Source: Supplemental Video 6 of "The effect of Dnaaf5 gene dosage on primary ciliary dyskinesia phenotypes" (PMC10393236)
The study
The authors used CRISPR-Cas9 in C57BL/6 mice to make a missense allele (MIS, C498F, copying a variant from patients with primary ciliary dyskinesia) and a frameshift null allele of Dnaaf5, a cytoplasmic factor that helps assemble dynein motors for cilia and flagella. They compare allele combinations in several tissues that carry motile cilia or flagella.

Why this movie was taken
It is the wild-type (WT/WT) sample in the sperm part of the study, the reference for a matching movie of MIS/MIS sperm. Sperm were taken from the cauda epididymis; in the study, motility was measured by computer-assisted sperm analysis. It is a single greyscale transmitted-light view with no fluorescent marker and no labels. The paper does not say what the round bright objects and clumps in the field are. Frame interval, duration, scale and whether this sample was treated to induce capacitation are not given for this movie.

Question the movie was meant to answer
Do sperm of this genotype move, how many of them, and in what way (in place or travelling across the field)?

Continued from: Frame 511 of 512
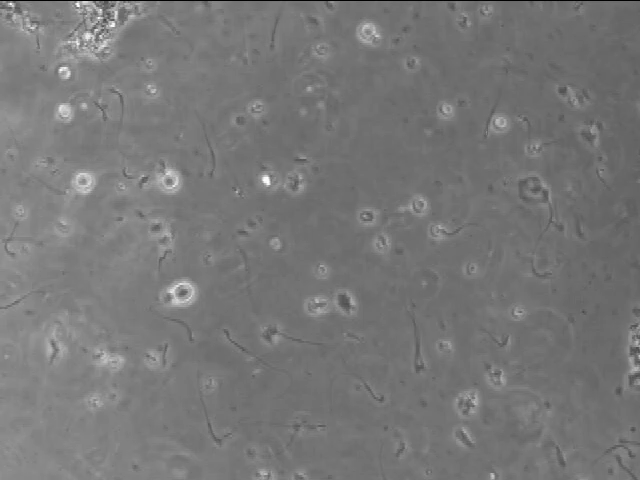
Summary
Wild-type cauda sperm power their own flagella: ATP-driven axonemal dyneins slide microtubule doublets, and switching sides reverses the bend. DNAAF5 (HEATR2) helps assemble those motors in the cytoplasm beforehand [PMC4168999]. The movie shows only the resulting movement, and because no frame interval is given, times are frame numbers. By frame 21 many sperm were bending while round bodies stayed still, arguing against bulk flow. The frames follow each stroke smoothly, and different cells kept different rhythms: about 15 frames per cycle above the large round body, 36 below it and 44 beside the thin tail. Around frame 271 a bend moved along one flagellum. Some sperm swung around a fixed end throughout. Others travelled, thicker end first: one came out from beside a round body after frame 147, separated from a neighbour near frame 200 and reached the straight sperm near the bright bodies by frame 407; another crossed the thin tail and was clear of it by frame 357. Beating continued to frame 511 without obvious failure. At least one straight sperm showed little or no beating.

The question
Wild-type sperm clearly move, and they do so in both ways. Many visible sperm beat, but a percentage cannot be given, because tails leave focus, cells overlap and a straight sperm may later bend. Several stay around one point: the hairpin near the field edge and the hooked sperm below the large round body shifted only a few per cent of a cell length in about 490 frames. At least six others can be followed continuously as they advance. Net distances were roughly one cell length for the sperm going along the lower edge, the one leaving the low tangle, the one below the clump-attached tail and the one passing two round bodies across the field, and about 0.7 of a length for the one reaching the straight sperm and for one heading to the lower edge. These paths wind and are slow relative to the beat; speed in real units is unknown. In the matching MIS/MIS movie, flexing is confined to a few cells with no comparable travelling tracks, and moving dark structures swept about 1% of the field against about 7% here. That is one movie each, with different cells and debris, so it fits reduced motility but does not measure its size.

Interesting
1. The mid-field pair, joined at its lower end, shifts by about a third to half of a cell length through frames 1–511 as it opens and closes, with the joined end in front, while nearby round bodies stay put. Joined sperm may progress together; drift of a loose pair is less likely but possible. Confidence is high for displacement, moderate for two cells and for propulsion. Continuous tracking with labelled heads, alongside inert beads and immotile sperm, would test this.

2. Fixed-end swinging and forward travel occur side by side. Attachment could hide swimming ability in the fixed cells, although in one study very few epididymal mouse sperm stuck to glass [PMC4440731], so contact with other cells or debris is an alternative; deep bends might also reflect hyperactivation. Confidence is high for the contrast, moderate for attachment and low for hyperactivation. Non-stick chambers, and capacitating versus non-capacitating medium with measured beat shapes, would separate these.

3. An active sperm arrives beside a nearly motionless one near the bright bodies (frames 407–511). Cells of one genotype may differ in viability, energy supply or attachment. Confidence is high for the contrast and for separate cells, since the active one was followed in from elsewhere, and low for cause. Viability dye, ATP measurement and gentle detachment could distinguish these explanations.

